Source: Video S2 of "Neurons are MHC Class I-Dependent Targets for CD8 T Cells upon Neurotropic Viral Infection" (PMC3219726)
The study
The authors infect cultured rat cortical neurons with Borna disease virus (BDV), a neurotropic virus that does not itself kill cells, add CD8 T cells taken directly from the brains of BDV-infected Lewis rats, and film how the two cell types interact.

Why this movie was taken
It is the infected-neuron condition of a T cell tracking experiment; a companion movie uses non-infected neurons. Neurons from Lewis rat embryos, infected for about 14 days, are loaded with calcein-AM (green, a dye filling live cells). CD8 T cells, sorted from rat brains 14 days after infection, are labelled with the membrane dye PKH-26 (red). Lines are T cell tracks computed in Imaris, coloured by time from blue (start) to yellow (end); the red dots may be tracking markers rather than raw dye signal. Single panel, confocal, 10X objective, 37°C, about one image every 20 s; the printed clock runs from 0 to about 30 min 40 s. Scale bar 100 µm.

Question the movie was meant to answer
How do brain-derived CD8 T cells move when placed on BDV-infected neurons?

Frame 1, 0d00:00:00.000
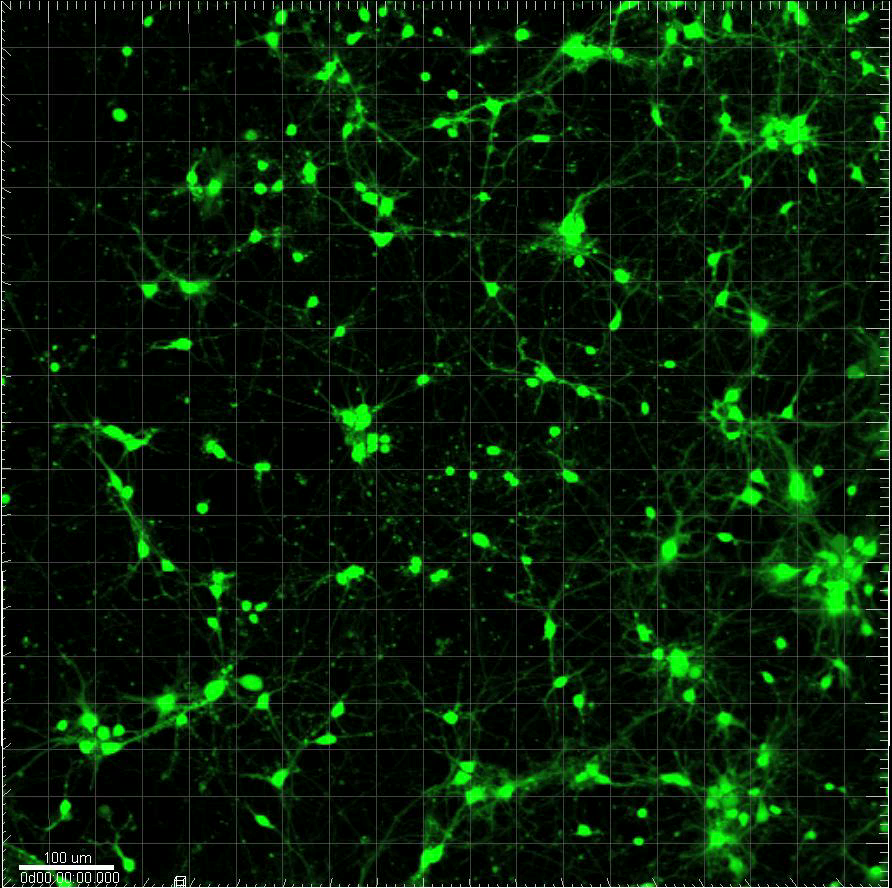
The system is a living network of rat cortical neurons that has carried Borna disease virus for about two weeks. Calcein is trapped only where esterases work and the membrane is intact, and here it fills cell bodies, single and in clusters, and the thin neurites linking them. Most neurons are therefore alive and still connected, as expected for a virus that does not kill its host cell. The virus has no label here, so infection is known only from the protocol. Some small, rounded, process-free bodies may be less healthy neurons or other cells that took up dye.

In general, CD8 T cells crawl over surfaces, testing MHC class I molecules with their receptors. Neurons normally display little MHC I, but infection or interferon can raise it. When a receptor binds its viral peptide, calcium signalling usually halts the cell, which then builds a synapse and may release perforin and granzymes. The experiment asks whether T cells already recruited to infected brain roam these neurons or slow and stay. A neuron whose membrane failed would lose calcein.

At time zero no PKH-26-labelled T cell or track is evident. The T cells have probably not yet settled into focus, or are not yet displayed, so this frame is the neuronal baseline.

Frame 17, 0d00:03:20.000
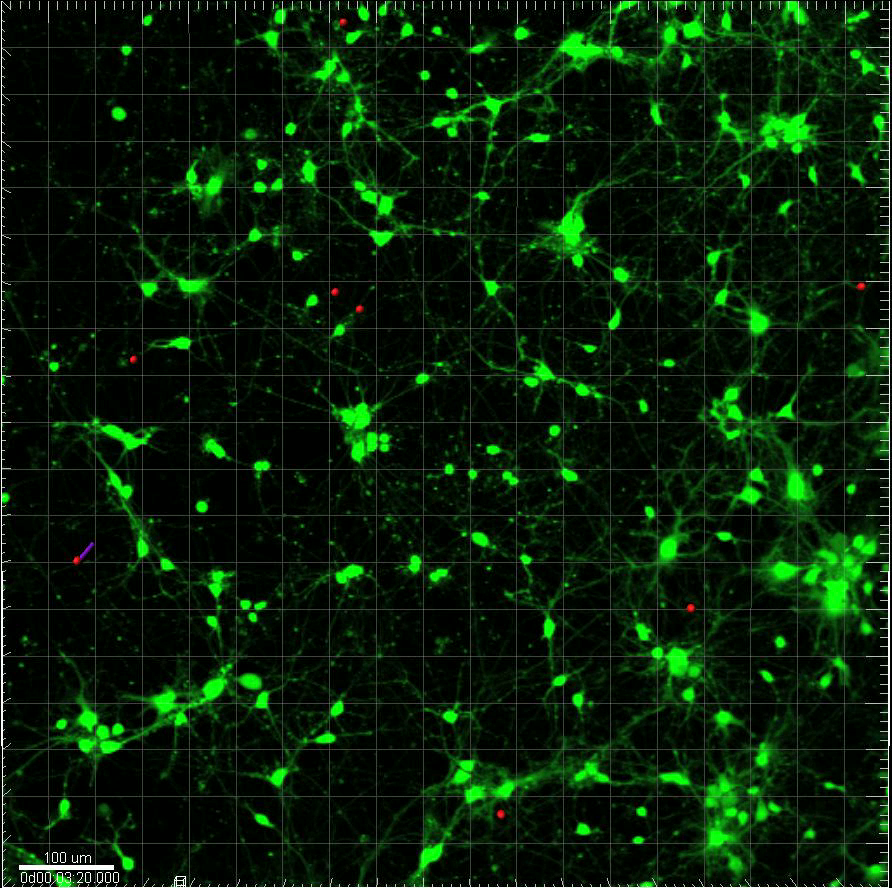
The CD8 T cells are now arriving on the neuronal network. None is marked through 1 min 40 s, three are present by 2 min 20 s, and eight by 3 min 20 s. They are probably settling from the medium into the focal plane, which supports the earlier guess, although tracking rules could also delay when a cell is shown.

One T cell, beside a chain of neurons, has a net track of roughly 25 µm. It covered this soon after appearing and then hardly moved for the last 40 s. That could be a quick crawl followed by a pause, or drift before its integrins gripped. Two others have held their places for about a minute. Most T cells lie between cell bodies, where fine neurites could still offer MHC I, but such brief stillness cannot separate antigen-driven arrest from simple attachment.

The neurons keep their shape and calcein, so no membrane failure is evident yet.

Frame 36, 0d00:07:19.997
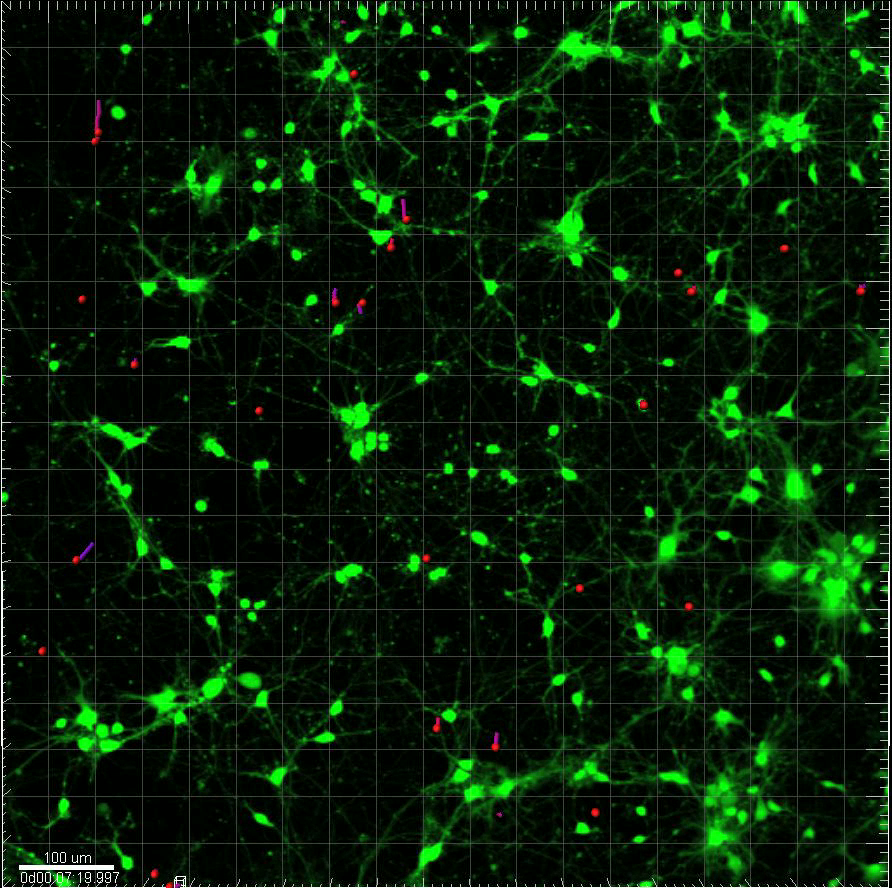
The CD8 T cells are still landing on the infected neurons, and most that land soon stop: about two dozen are now marked, against eight before. Newcomers often move 15 to 35 µm in their first minute or two and then slow sharply. One beside a neuronal cluster shifted about 20 µm within 80 s, then stayed put. Most of these early paths run the same way while the neurons shift by only about 2 µm, so stage drift is excluded. This favours passive carriage by the medium until integrins grip, the drift alternative raised earlier, over independent crawling.

Among the early arrivals, the cell beside the neuron chain has barely moved for four minutes, and others have shifted only 5 to 10 µm. Such slow creep fits firm adhesion, perhaps with antigen recognition, which these data cannot show. Two early cells are unmarked at this moment, but both markers have blinked off and on in place during these minutes, so dropout by the tracker is likelier than detachment. One T cell now overlies a small calcein-filled body; the marker hides its middle, but the visible rim stays bright, and the other neurons keep their dye.

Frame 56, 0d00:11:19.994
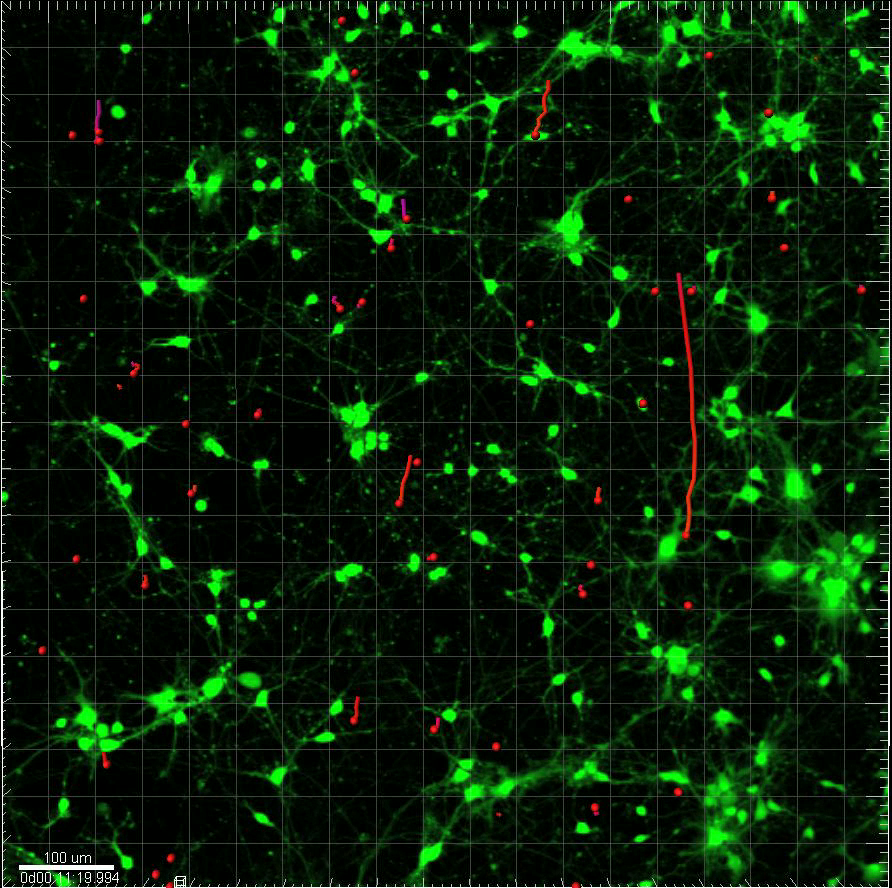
Most CD8 T cells that touch the infected network still stop, and their marked number has risen to roughly 45, nearly double. One midfield arrival shows the braking: it covered about 17 µm in one 40 s span, then about 12, 6 and 3 µm, as expected if adhesion is strengthening. Another travelled about 55 to 60 µm onto a calcein-filled cell body.

One T cell appears to travel about 270 µm to beside a large neuron. Only its first 65 µm is doubtful: that step spans 40 s with no marker in between, and another cell settled near the track's origin meanwhile, so the tracker may have joined two cells. From there the path is continuous, and the cell slows steadily from about 100 to 35 µm/min. CD8 T cells crawling on cultured cortical neurons average only about 4 to 6 µm/min (PMC9960285). It also shares the other newcomers' direction, so passive carriage with weak, growing grip is likely.

Many early arrivals remain within a few micrometres. Neurons keep their calcein, including the visible part of the small body under a T cell for about four minutes, so stopping has brought no visible membrane failure.

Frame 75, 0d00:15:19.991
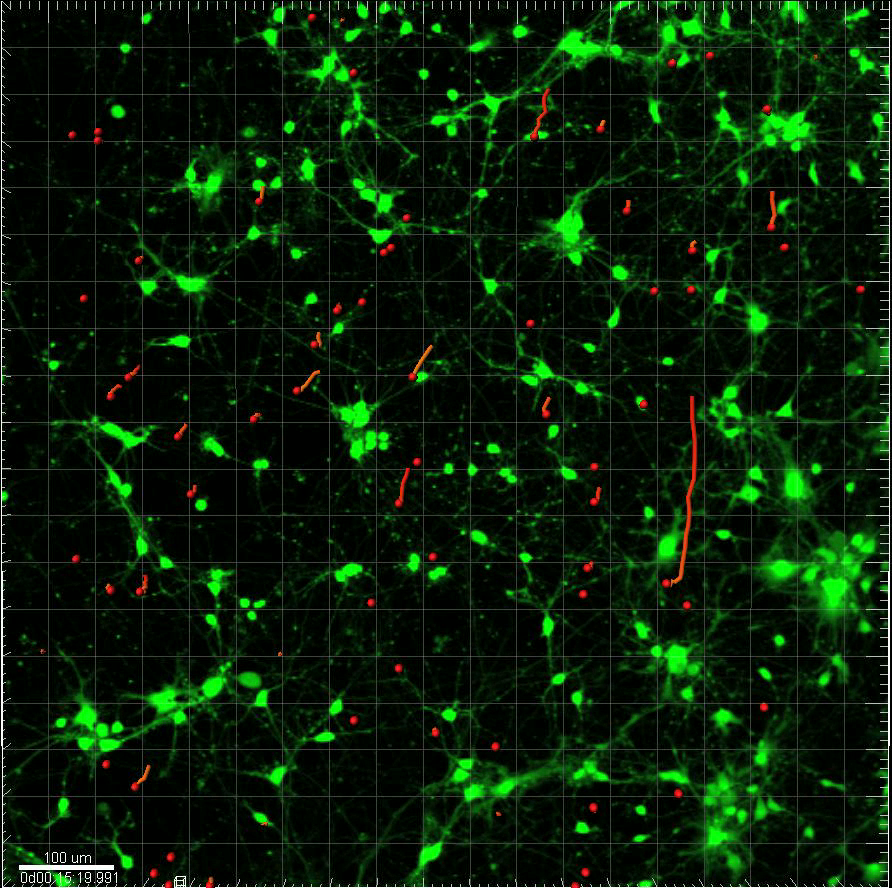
Braking and adhesion still dominate: about 60 CD8 T cells are now marked, against roughly 45, and most hold their places. The fast T cell that reached the large neuron has nearly stopped. It moved about 27, 12 and 10 µm in successive 40 s spans, then turned and crept sideways by a few micrometres. That fits strengthening integrin grip, with perhaps some slow active crawling.

Newcomers repeat the pattern: one slid about 38 µm and now lies against a neuronal body, another slid about 30 µm, and another has stayed beside a pair of neurons for over two minutes. Their paths are still roughly parallel, but several now slant the same new way, as expected if the medium's flow has shifted. A few cells already attached slipped about 7 to 13 µm in the same general direction, so early grip is weak, though much firmer than at landing.

One stationary T cell lost its marker and regained it, so vanished markers need not mean detachment. Neurons in contact keep their calcein, including the visible part of the small body after about eight minutes and the body reached by a T cell four minutes ago.

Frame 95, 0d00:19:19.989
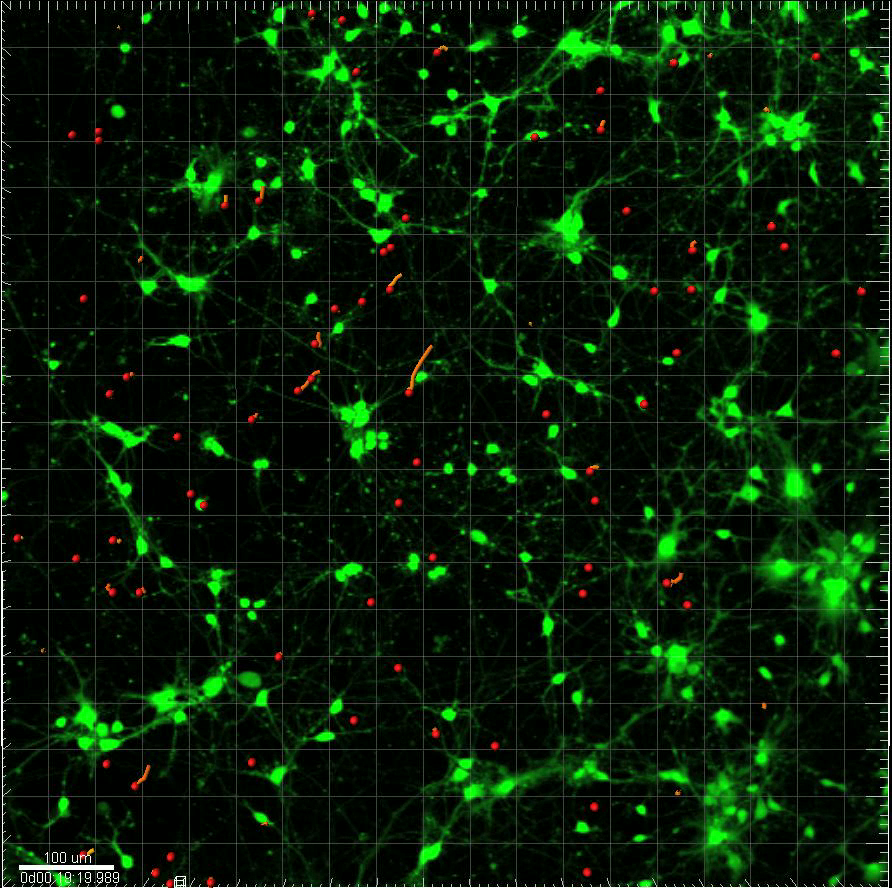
The attached CD8 T cells have mostly entered a stationary phase. About 70 are now marked, so arrivals appear to be slowing, and most hold within about 5 µm for the full four minutes. Lymphocytes crawling freely on other surfaces typically make several micrometres a minute, so these cells are not roaming the infected network. Their paths shorten partly because the display drops older positions. The formerly fast T cell beside the large neuron has stayed put throughout.

A newcomer midfield repeats the braking, slowing over about 20 µm and then holding for roughly two minutes. The T cell noted earlier against a neuronal body had not docked firmly: it slid a further 17 µm or so past that body before stopping. Touching a neuron therefore does not guarantee arrest. Sustained stopping could reflect viral peptide recognition or integrin adhesion alone; the non-infected companion is the needed comparison.

The small body under a T cell keeps its calcein after about 12 minutes, so its membrane shows no evident failure.

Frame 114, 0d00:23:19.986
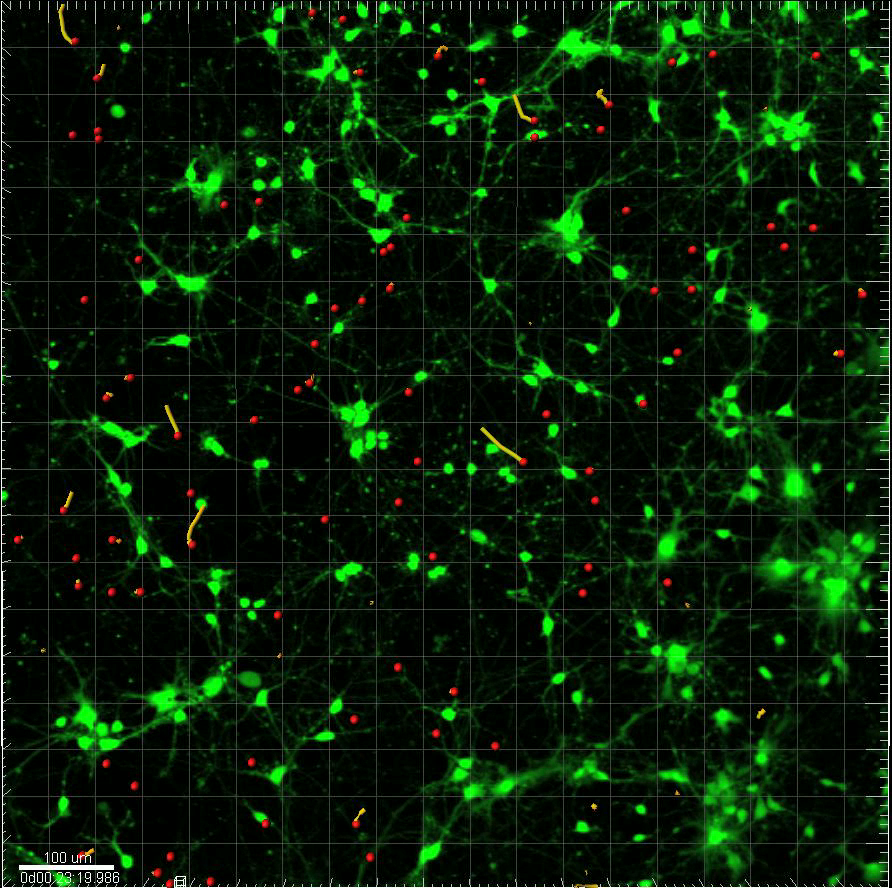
Most attached CD8 T cells remain arrested while others keep landing, bringing the marked total to roughly 80 from about 70. One newcomer, first marked over a small rounded, calcein-filled body as this interval opened, did not stop there: it slid off within 20 s and moved about 25, 13, 5 and 2 µm in successive 40 s spans, then held. This is the usual braking after landing, so its brief overlap with the body was probably chance and not a broken attachment. That body keeps its calcein, as do most other cells. One large oval body beside a neuron chain has dimmed by about 40% since the start with no T cell near it, so its dye loss is not explained by contact.

Flow probably explains much of this motion. Movers in the first half mostly slant one way, while later ones slant the other, including an attached cell that slipped about 15 µm. Crawling cells choosing their own paths would be unlikely to turn together. The newest midfield T cell still moves at roughly 40 µm/min, so it has not gripped firmly.

Another newcomer stopped where a settled T cell sat, and only one marker then remained. The tracker probably merged them, so that loss need not mean detachment.

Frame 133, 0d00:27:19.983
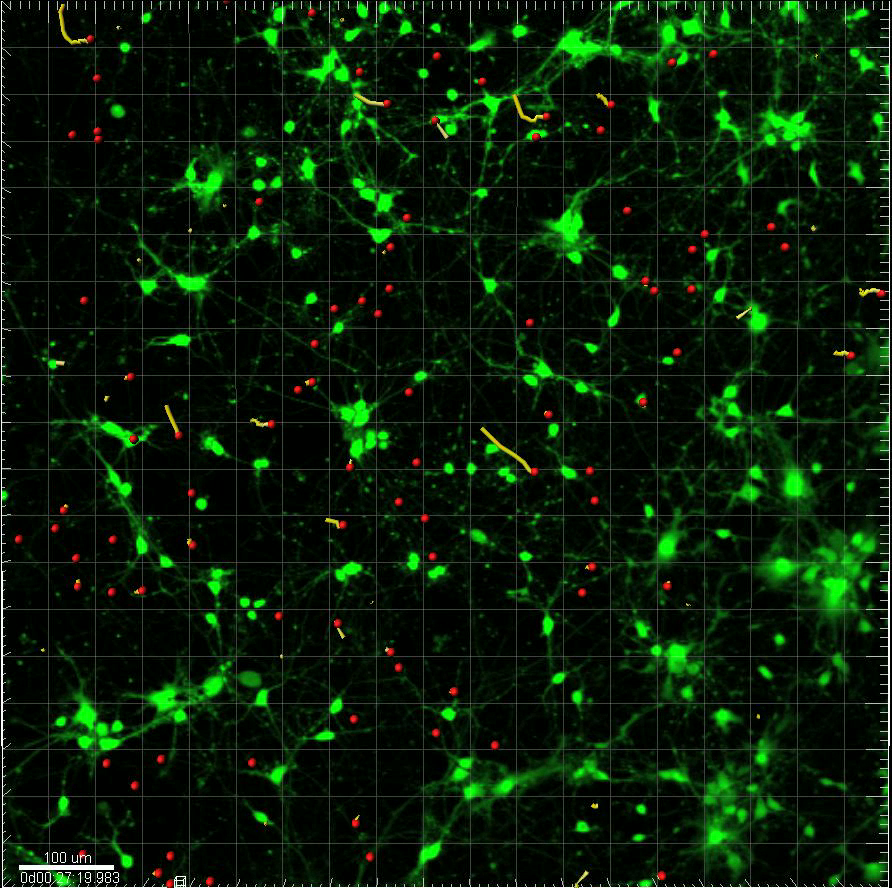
Most CD8 T cells stay arrested on the infected network, and landings still slightly outnumber losses, with nearly 90 now marked. The fast midfield newcomer gained its grip, advancing only about 15 µm more, and the T cell that slid off the small body has held its place.

Some settled cells are less firmly fixed than they looked. One slipped about 13 µm in 40 s and then stopped, like the earlier braking. Another crept steadily, about 18 µm over four minutes, without braking. At roughly 5 µm/min this matches active crawling of CD8 T cells on cultured cortical neurons (PMC9960285), but several other slipping cells moved the same general way while the neurons stayed still, so altered flow acting on weak grip remains possible. Late newcomers head differently.

One new T cell has kept one spot on a neuronal body for over a minute, although its marker blinked off in between, and another lies against a cell cluster. Both contacts are too brief to show antigen recognition. Contacted neurons keep their calcein, so no membrane failure is evident.

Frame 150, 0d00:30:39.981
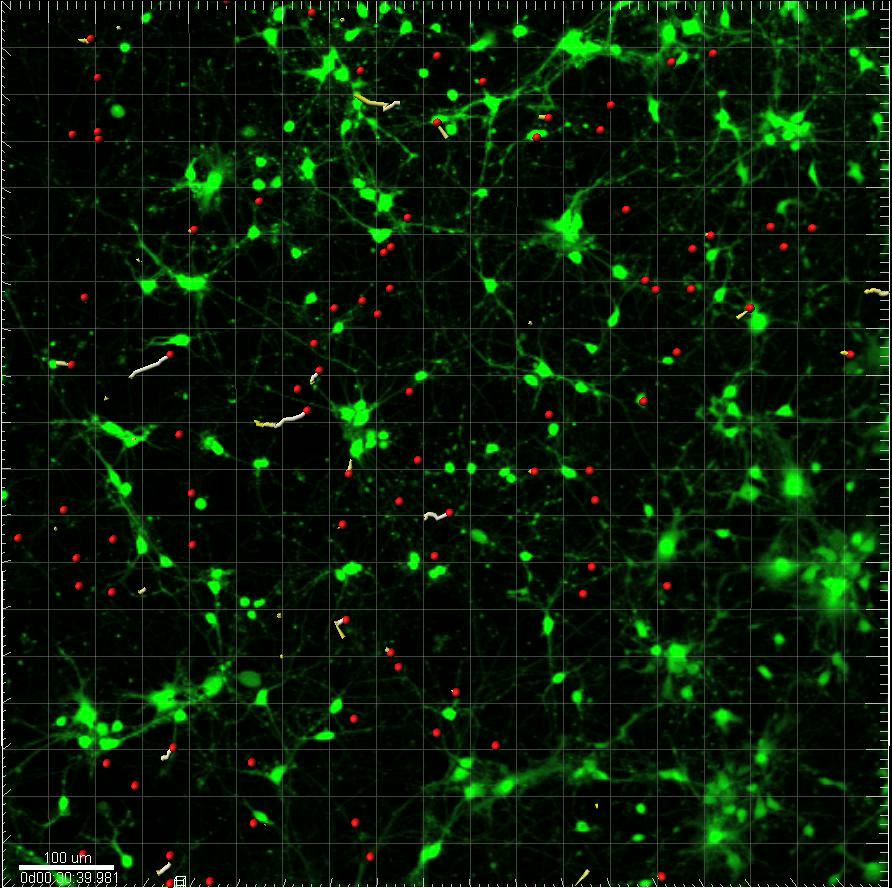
Most CD8 T cells end the movie arrested on the infected network, but a minority break loose together. In roughly the last 80 s, several settled cells across one half of the culture start sliding in one shared direction. One that had barely moved travels about 34 µm in 40 s, then about 13 µm; another advances about 17 µm in each of two such spans. The second is the slow creeper seen before, which was still edging forward at a few micrometres a minute and then sped up several-fold. The neurons stay still, the bouts are nearly simultaneous and parallel, and their speeds of about 25 to 50 µm/min far exceed crawling on cultured cortical neurons (PMC9960285). A change in flow acting on weak grip is therefore likelier than crawling, although active release cannot be excluded. Most neighbours between the sliders do not move, so grip differs from cell to cell. The other half stays nearly motionless, as does the formerly fast midfield cell.

The marked total has stopped rising clearly. The T cell on a neuronal body has lost its marker, while several others regained theirs, so detachment is uncertain.

Contacted neurons keep their calcein and their neurites show no new beading, so half an hour of contact brings no evident membrane failure, though slower injury remains possible. Whether viral antigen causes the arrest depends on the non-infected companion.

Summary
Rat cortical neurons carrying Borna disease virus form the living network on which brain-derived CD8 T cells land, brake and mostly stop. At 0 min only calcein-filled neurons were evident. T cells were first marked at about 2 min, then numbered about two dozen by 7 min 20 s, 60 by 15 min 20 s and 80 by 23 min 20 s, with little rise at the end. Newcomers typically slid 15 to 40 µm, slowed over one to two minutes, then held within a few micrometres. This fits adhesion gaining strength, probably through integrins, with or without recognition of viral peptide on MHC I. Much of the sliding was parallel over still neurons and often faster than crawling, so flow probably contributed. In the last 80 s, several settled cells slid together. T cells overlay few cell bodies, and contacted neurons kept their calcein, so no rapid membrane failure was evident, as far as the markers allow.

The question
Brain-derived CD8 T cells on infected neurons mostly arrest. They move briefly after landing, then stay nearly still, and a minority slip or slide again. Once marked for three minutes, about 94% shift less than 5 µm over the next four. The arrest is clear when 15:20, 23:20 and 30:40 are compared: many cells keep the same places, including one on a small calcein-filled body since 7:20 and one on a larger body since about 11:20. Braking shows in the long track ending beside a large neuron at 15:20. Late sliding shows at 30:40. Flow blurs passive and active movement, and markers that blink off make some paths and losses uncertain.

This movie alone cannot say whether infection or antigen causes the arrest. In the non-infected companion, settled brain-derived cells are about as still, but excursions over 20 µm are somewhat commoner (about 20 to 40% of tracked cells, depending on how tracks are joined, against 17% here) and the paths bend more. Lymph node T cells on infected neurons make such excursions in about half of tracks. With one movie per condition, this suggests that infection reduces wandering, not that it is required for stillness.

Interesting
1. Moving T cells share a direction that turns with time, from 7:20 through 15:20 and 23:20 to 30:40. Changing flow is likely (fairly sure); a shifting chemokine gradient is less likely. The lymph node companion's long tracks are also nearly parallel. Inert beads added with the T cells, or a still, sealed chamber, would test this.

2. A few calcein-filled cells dim between 0 and 30:40 without a marked T cell on them, while most neighbours stay bright. About one in twenty loses 30% or more, and a large oval body loses half with no T cell within about 40 µm. No cell body measured in the non-infected companion dimmed that far. They could be leaking or exporting dye, bleaching, or leaving focus, which is likely for those grouped near one corner (low confidence in injury). A membrane-impermeant death dye, z-stacks and infected cultures without T cells would separate these.

3. Most T cells arrest between cell bodies, but only about as expected by chance: 3 of 73 final cells lie on a body, and bodies cover about 5% of the field. The T cells therefore show no preference for cell bodies. Fine neurites could present antigen, or the coated substrate could simply be sticky (sure of the location, unsure of the cause). Neurite and MHC I staining, T cell calcium imaging, and blocking MHC I or LFA-1 would test it, alongside cell-free coated areas.

